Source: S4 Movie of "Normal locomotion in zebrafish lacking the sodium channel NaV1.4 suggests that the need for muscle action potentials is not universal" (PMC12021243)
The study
NaV1.4 is the voltage-gated sodium channel of skeletal muscle. In zebrafish it is encoded by two genes, scn4aa and scn4ab. The authors disrupted both with CRISPR-Cas9 (double knockout, NaVDKO) and compared these fish with wild type to test what muscle action potentials contribute to movement.

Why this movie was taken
It is one of the behaviour tests on embryos. A 4-dpf NaVDKO fish is in viscous 2% (w/v) methylcellulose, in which moving needs more power than in water. The tail is pinched with forceps to elicit a response. Single panel, greyscale stereomicroscope view, with no fluorescent marker. The methods give high-speed recording at 1,000 frames per second; the playback rate and whether every recorded frame is included are not stated. No clock or scale bar is visible in the first and last frames. A wild-type fish in the same solution is shown in a separate movie (S3).

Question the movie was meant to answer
How, if at all, does a NaVDKO fish move when its tail is pinched in a viscous solution, and how far and how fast does its body turn?

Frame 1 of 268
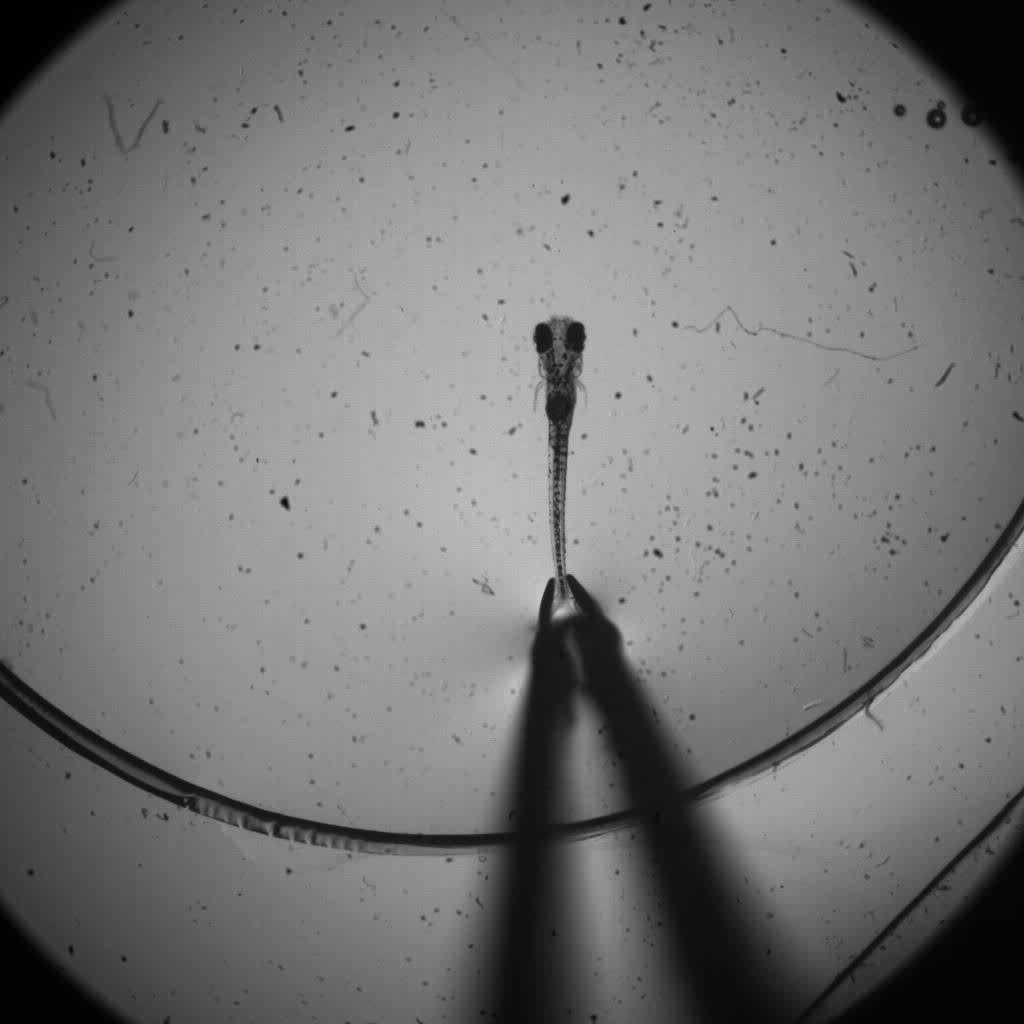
At rest, this 4-dpf NaVDKO fish holds its trunk nearly straight, with no sign of active bending: head, swim bladder region and tail lie along one axis, and the open forceps tips flank the tail near its end. From a single frame I can't tell whether they already touch the skin.

A tail pinch should excite somatosensory neurons, which drive spinal and hindbrain circuits and then motor neurons. Acetylcholine released onto the segmented trunk muscle depolarises the fibres. In the textbook scheme NaV1.4 turns that synaptic potential into an action potential, although whether larval zebrafish fast fibres rely on one is disputed (PMC12604801). The voltage sensor CaV1.1 then triggers calcium release from the sarcoplasmic reticulum, and myosin pulls. Contraction on one side bends the body, and alternation between sides makes swimming.

Both NaV1.4 genes are disrupted here, while neuronal sodium channels should be spared, so the reflex command probably still reaches the muscle. Zebrafish fast fibres receive synapses along their length, on average about 14 µm from any point of the membrane in adults (PMC12604801), so synaptic depolarisation alone might trigger contraction. Methylcellulose raises drag, so the test is whether that contraction is strong and fast enough to turn the body. The straight posture is the baseline; it says nothing yet about muscle strength.

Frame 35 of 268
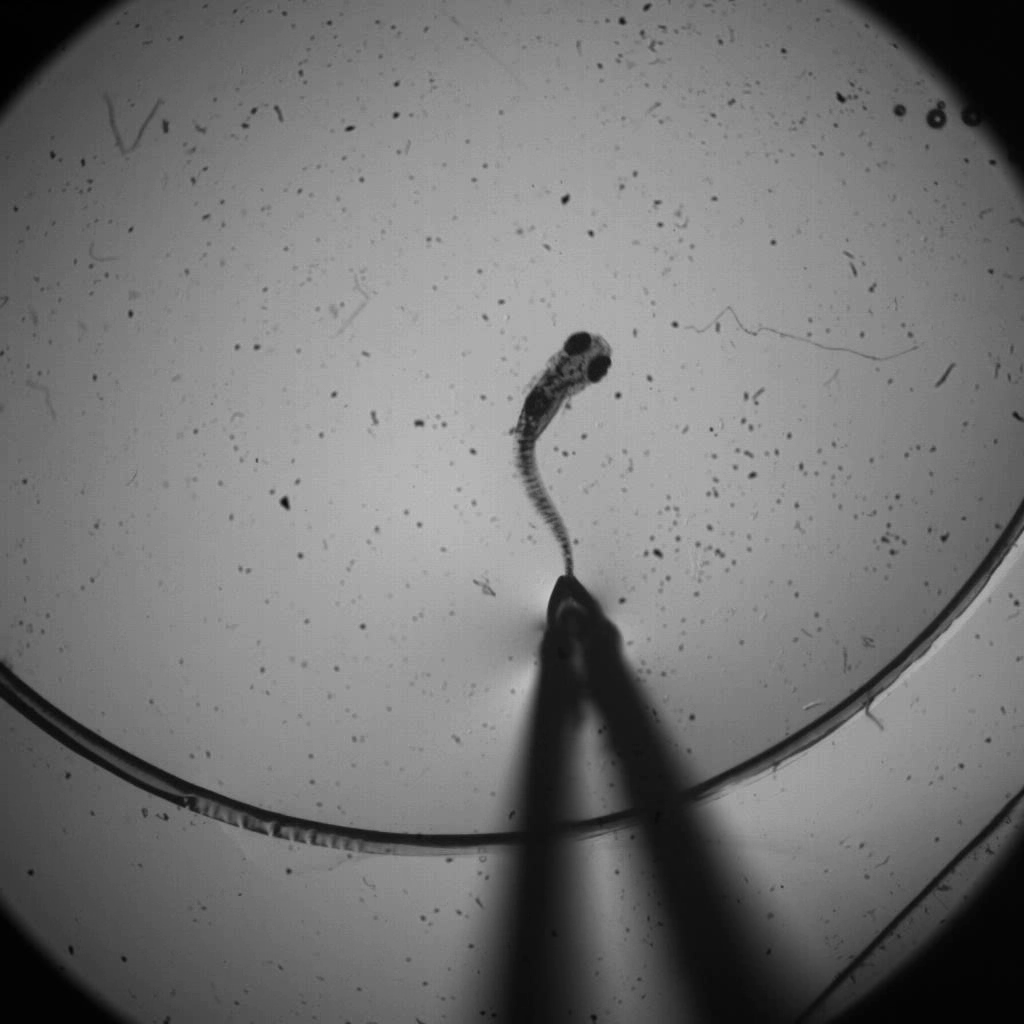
The NaVDKO fish answers the pinch with active, alternating bending, so its trunk muscle can still contract without NaV1.4. The head starts to turn at frame 11, while the forceps tips are still closing (shut by about frame 13), so touch or the first squeeze is probably enough to start the reflex. It reaches about 33° from the resting axis by frame 16, about 25° on the other side by frame 24, and about 45–50° back on the first side by frame 35.

Each bend passes from trunk to tail, giving the S-shape of a travelling wave. Once shut, the forceps barely move, so the fish is generating these bends. Spinal circuits are probably alternating the two sides, and each side must relax quickly enough for the next bend.

The first cycle takes about 19 frames. That is about 19 ms, because the lamp flickers every 8.33 frames without a break, as a 120-Hz flicker filmed at 1,000 frames per second would, so each frame is very probably 1 ms. The turns are therefore fast, at up to about 9° per millisecond.

Acetylcholine-driven depolarisation may be enough to engage CaV1.1 directly. Slow fibres, or a residual sodium current, could also contribute.

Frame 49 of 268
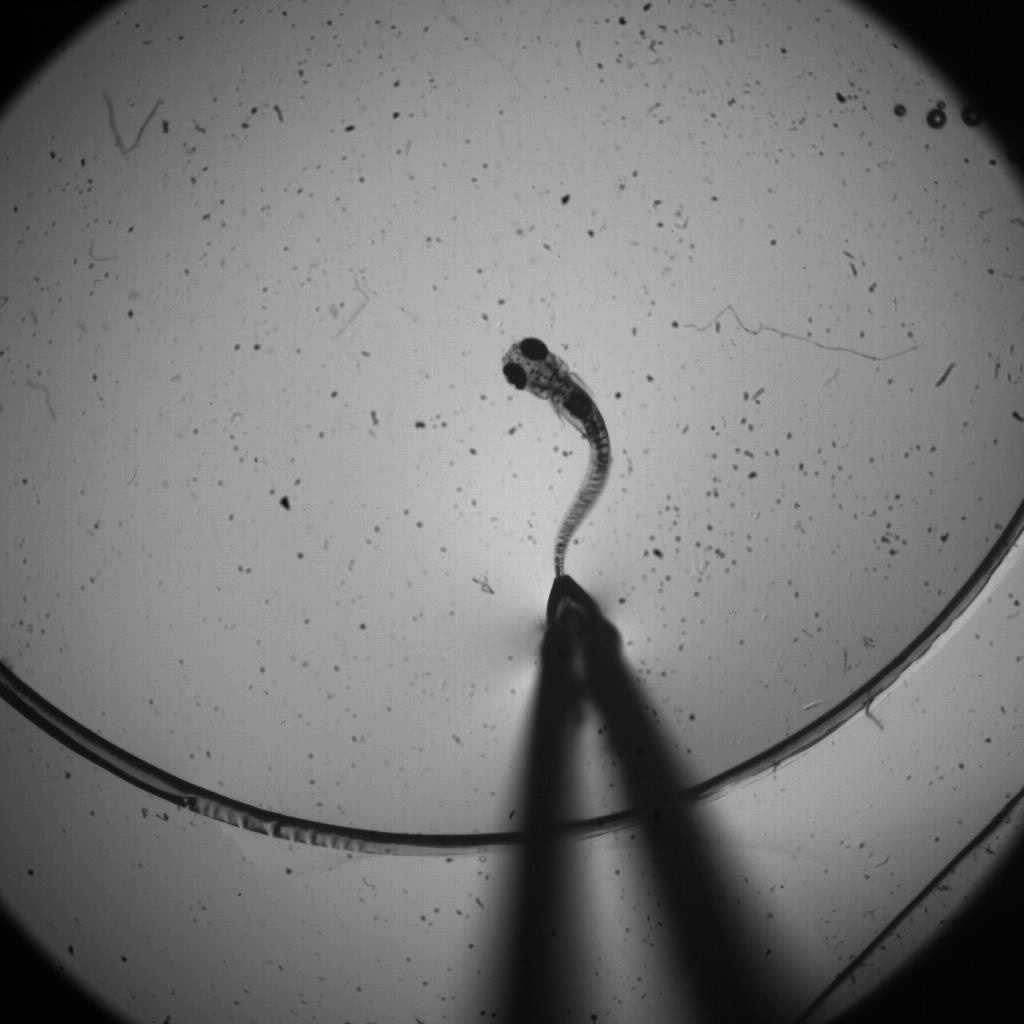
The NaVDKO fish drives another strong bend, its trunk muscle turning the head through about 100°, from roughly 45–50° on one side of the resting axis to about 54° on the other. Elastic recoil could help straighten the trunk, but in viscous medium it can't readily explain the opposite curvature, so the muscle on the new inner side is probably contracting actively.

The turn is fastest between frames 37 and 47, at about 9° per frame on average and 10° at its peak, and slows at both ends. The old bend travels toward the held tail while a new one forms near the swim bladder by frame 44. This fits successive myomeres contracting and relaxing in sequence, presumably with calcium release and reuptake fast enough to let the old side lengthen.

Returning to the side reached at frame 24 took about 24 frames, against 19 for the first cycle, so the rhythm is slowing as the bends grow. Larger bends may take longer against drag: in other work, wild-type larvae also beat more slowly in thicker fluid while keeping the size of their bends (PMC11930232). Whether losing NaV1.4 adds to this needs the wild-type comparison.

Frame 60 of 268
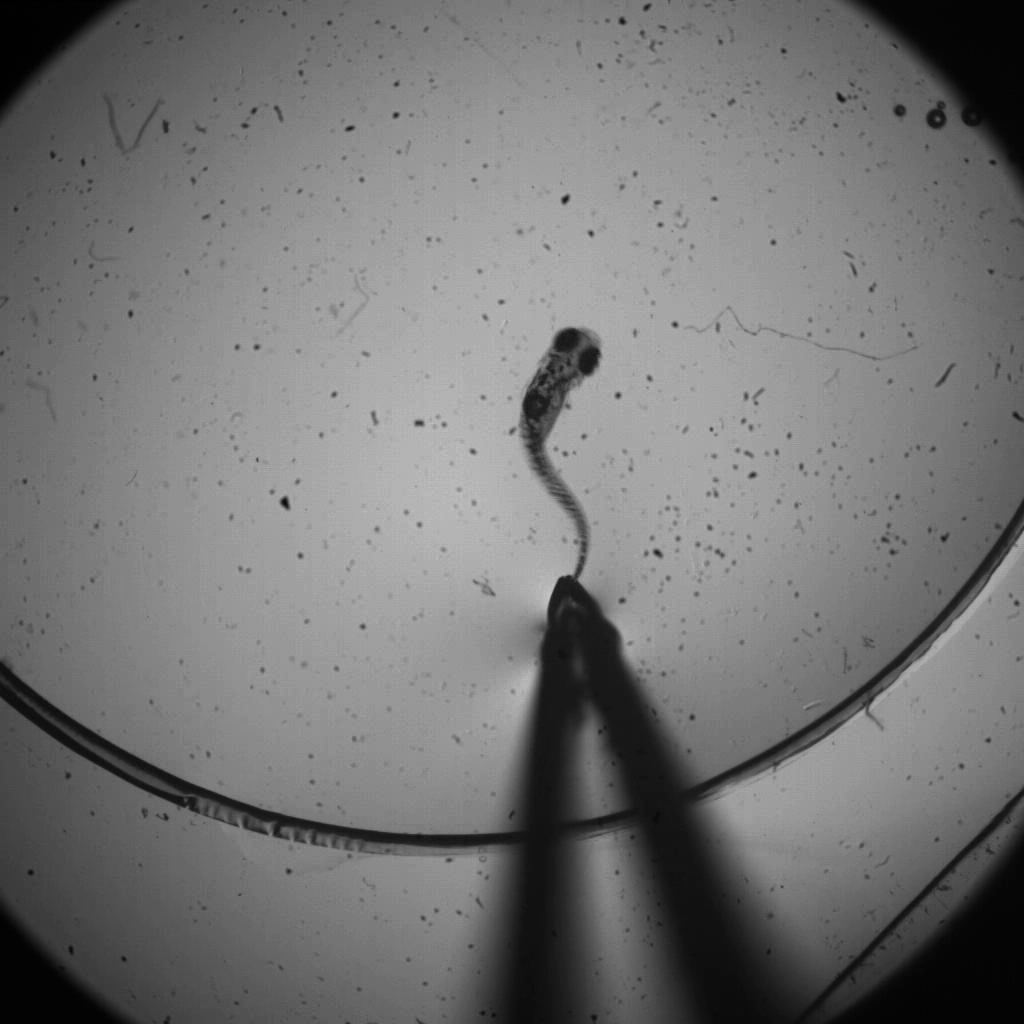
The NaVDKO fish reverses again: trunk muscle swings the head from about 55° on one side of the resting axis to nearly 40° on the other in 11 frames. It accelerates from about 6° per frame to 9–10° as the head crosses the axis near frame 56, close to the previous turn's peak, so the muscle shows no obvious loss of speed over these two turns.

The old bend travels from mid-trunk almost to the held tail, while the opposite bend appears behind the swim bladder by frames 55–56. Anterior myomeres on the new inner side are probably already shortening while posterior myomeres on the other side remain active, although the body's stiffness could carry some of the wave passively.

Spinal motor neurons probably set this head-to-tail order. Without NaV1.4, each fibre's contraction may follow its synaptic depolarisation in a graded way, but the movie cannot show membrane voltage. The head is still turning, so the final angle is not yet known.

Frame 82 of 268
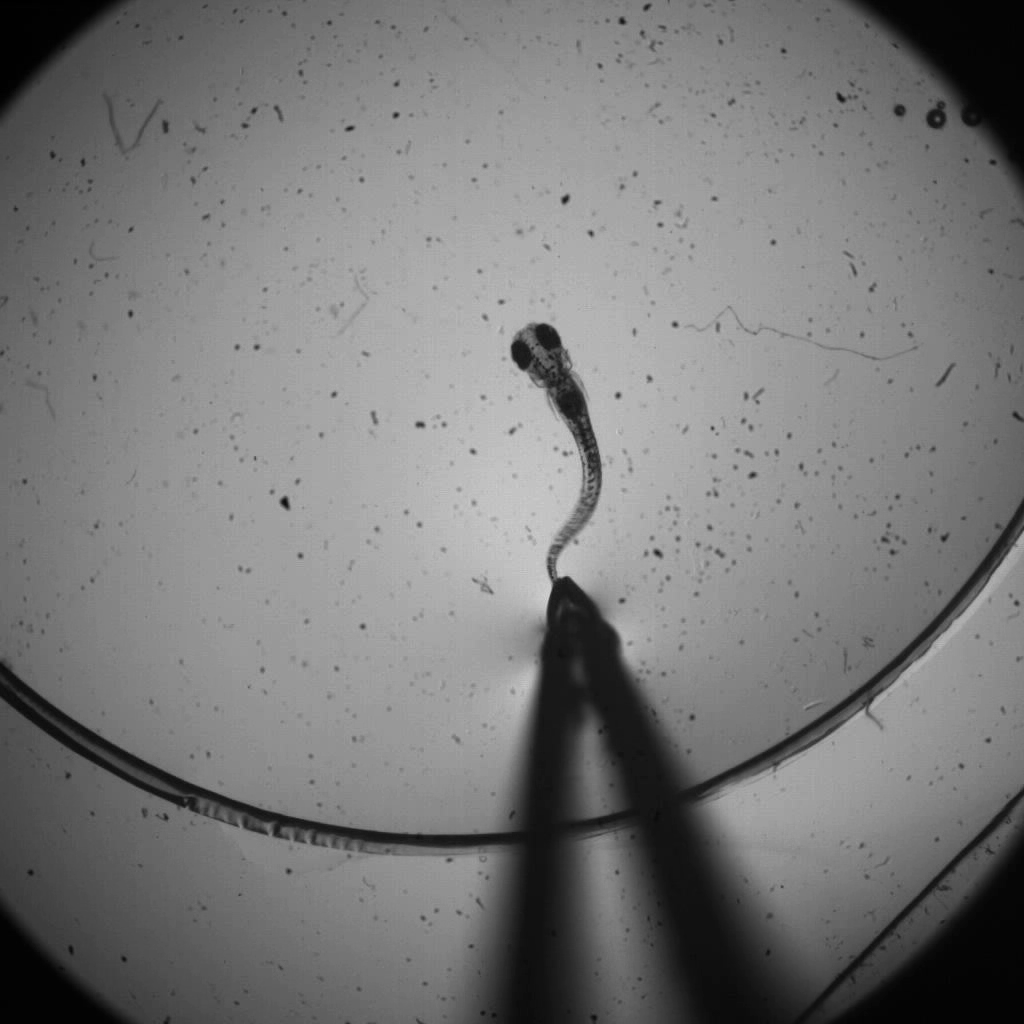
The NaVDKO fish completes the previous turn and drives one more, but this last bend is smaller. The head reaches about 55–60° from the resting axis near frame 64, then swings to roughly 35° on the other side by frame 78 and hardly turns further by frame 82. Peak speed is still about 10° per frame, between frames 71 and 75, so the trunk muscle keeps its speed while the far-side excursion falls from the earlier 54°.

The old bend travels into the held tail as a new one forms around the swim bladder by frame 75 and reaches mid-trunk by frame 82. Even with the head stalled, the wave keeps passing backward, consistent with posterior myomeres being recruited later.

Same-side peaks near frames 35 and 64 suggest a cycle of about 29 frames. The smaller bend could mean weakening synaptic drive or muscle force, or a normal shift from escape turns to swimming; one bend cannot separate these.

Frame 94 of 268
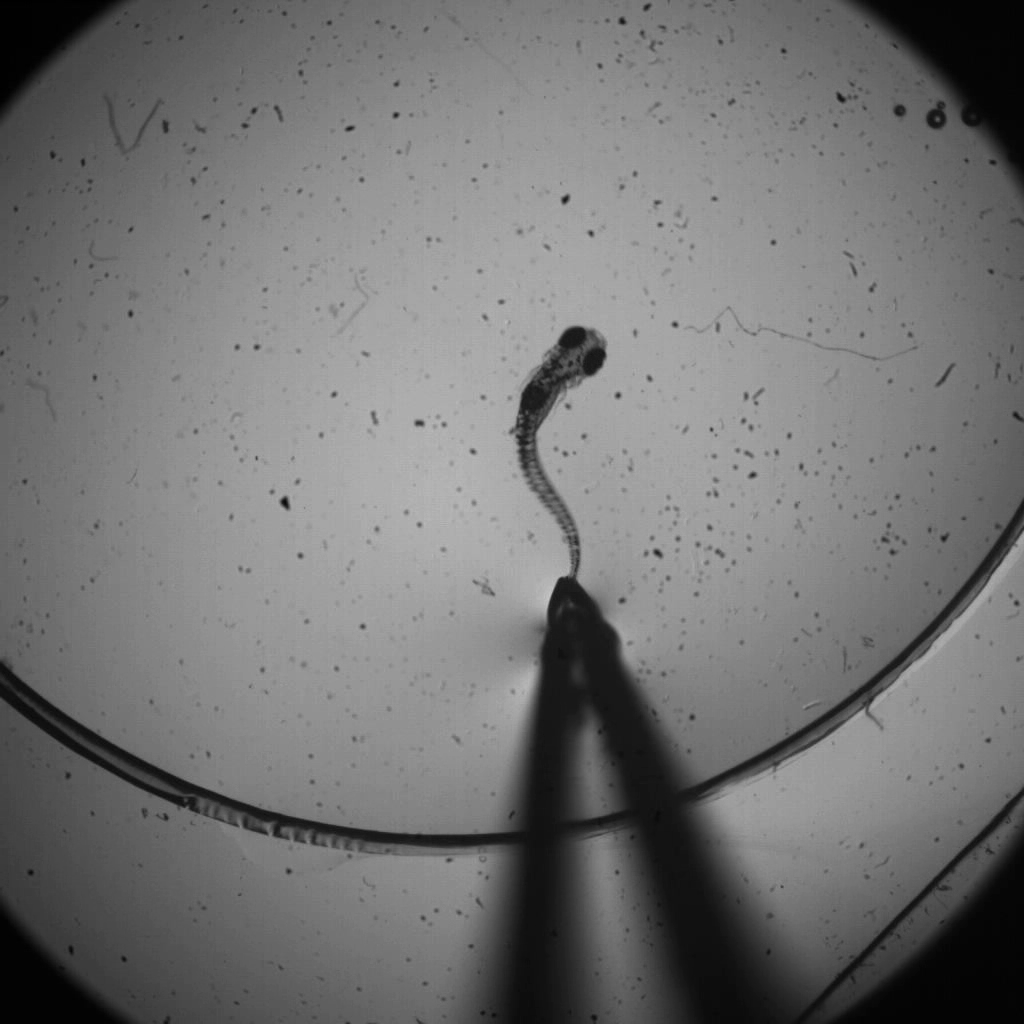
The NaVDKO fish reverses again, so the smaller bend before it did not mark a failing muscle. Trunk muscle on the opposite side turns the head from about 32° on one side of the resting axis to roughly 45° on the other. Rotation starts slowly, at about 3° per frame, holds near 8° per frame between frames 84 and 90, then slows. That is slightly below the earlier peaks of 9–10°, but within my measuring error.

The old mid-trunk bend travels to just ahead of the held tail, while the opposite bend appears behind the swim bladder by frames 88–90. Anterior myomeres have probably switched sides while posterior ones finish the previous contraction.

The head crosses the axis near frame 87, about 31 frames after its same-direction crossing near frame 56, supporting a cycle of about 30 frames. Spinal drive, relaxation and contraction therefore still repeat steadily, as if synaptic depolarisation keeps engaging the contractile machinery. The final angle is not yet clear.

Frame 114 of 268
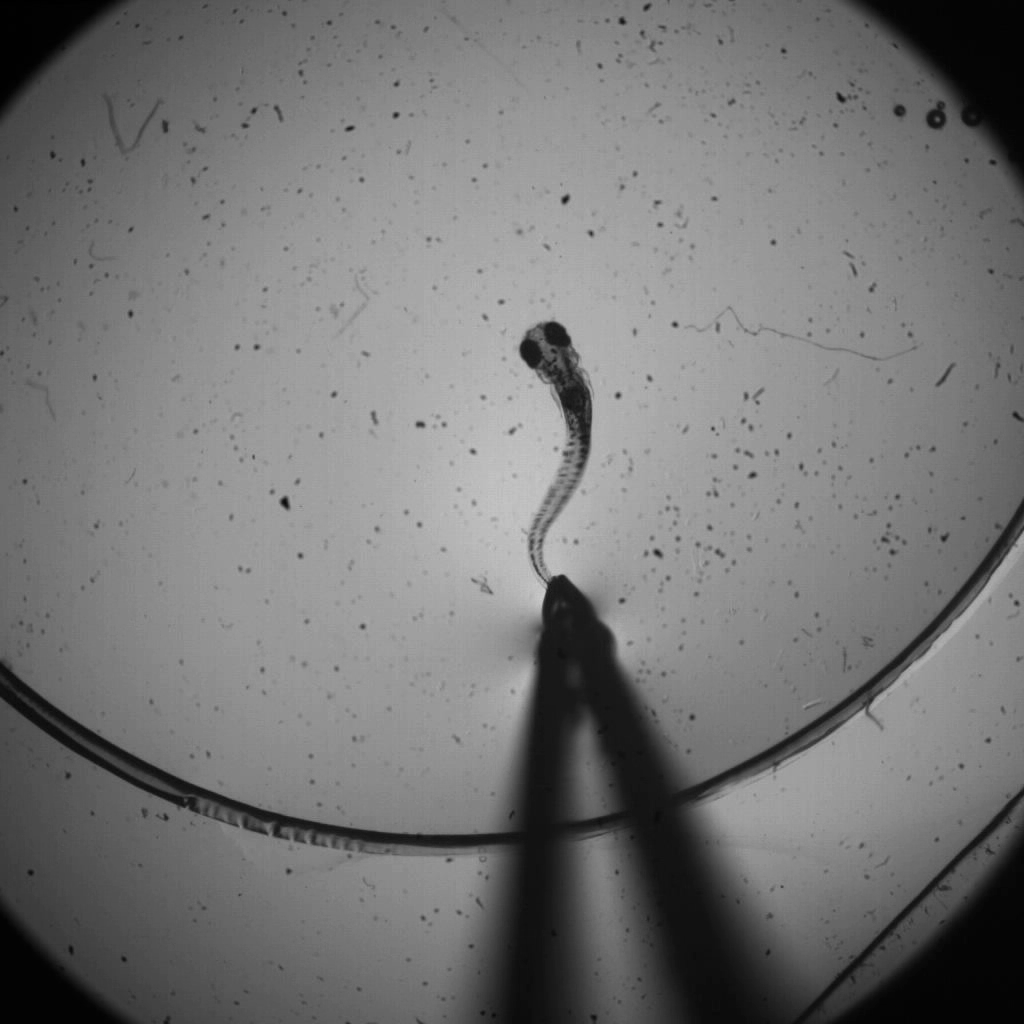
The NaVDKO fish completes one turn and makes another, still with both sides alternating, but its rhythm is now slightly slower. The head peaks at nearly 50° from the resting axis around frame 97, lingers there, then turns to about 30° on the other side by frame 114. Rotation reaches 8–9° per frame between frames 107 and 111, close to earlier turns, then falls to about 3°, so the delay lies mostly in the reversal.

The trunk forms almost a single curve by frame 104, and that bend moves toward the held tail while the new one appears near the swim bladder by frames 107–111. Myomeres on one side are probably contracting together before the anterior ones switch.

Same-side peaks are now about 33 frames apart, against 29 before, and the peak is below the earlier 55–60°. Spinal drive may be waning, as swimming bouts normally do, or muscle relaxation or force build-up may be slowing; the movie cannot separate these. Peak speed largely persists without NaV1.4, which argues against marked fatigue so far.

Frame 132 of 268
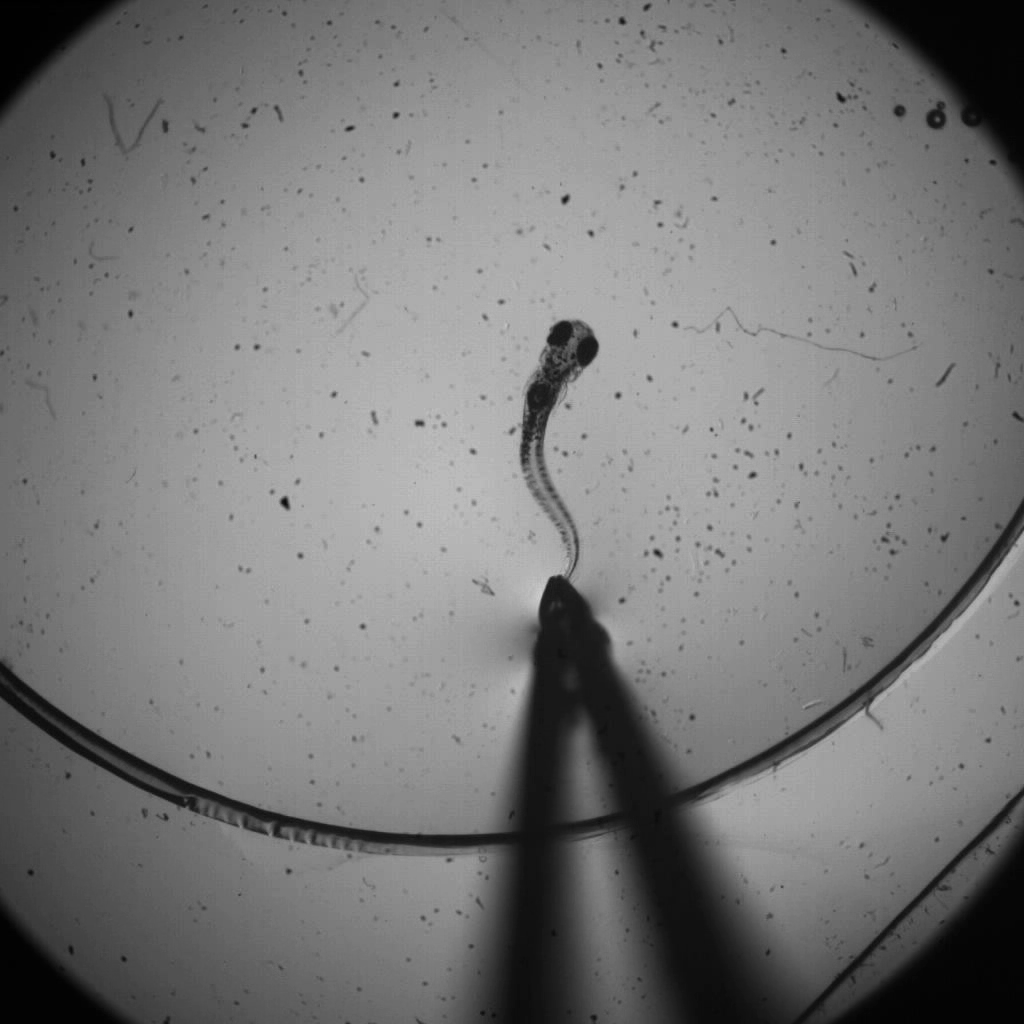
The NaVDKO fish makes another full reversal, but its bends are now clearly smaller and further apart. The head lingers at 30–35° from the resting axis until about frame 118, crosses it near frame 124, then slows to little more than 1° per frame at about 30–33° on the other side. Earlier peaks on this side were about 45–60°.

Same-direction axis crossings are now about 37 frames apart, against 31 before. Most of the delay is in the reversal: once moving, the head still reaches about 7° per frame. The old bend keeps travelling toward the held tail, and a new one appears behind the swim bladder by frames 126–129, so head-to-tail coordination survives.

The tail is also slipping in its grip: by about frame 116 the fin fold shows outside the jaws, and about a tenth more trunk and tail lies free than at the start. The fish therefore pulls hard enough to work its tail out, and the changing anchor may alter its bends.

Slowing with preserved order fits spinal drive winding down late in a swimming bout. Weaker synaptic depolarisation or slower relaxation in fibres without NaV1.4 could also contribute; wild-type bouts in the same medium are needed to distinguish these.

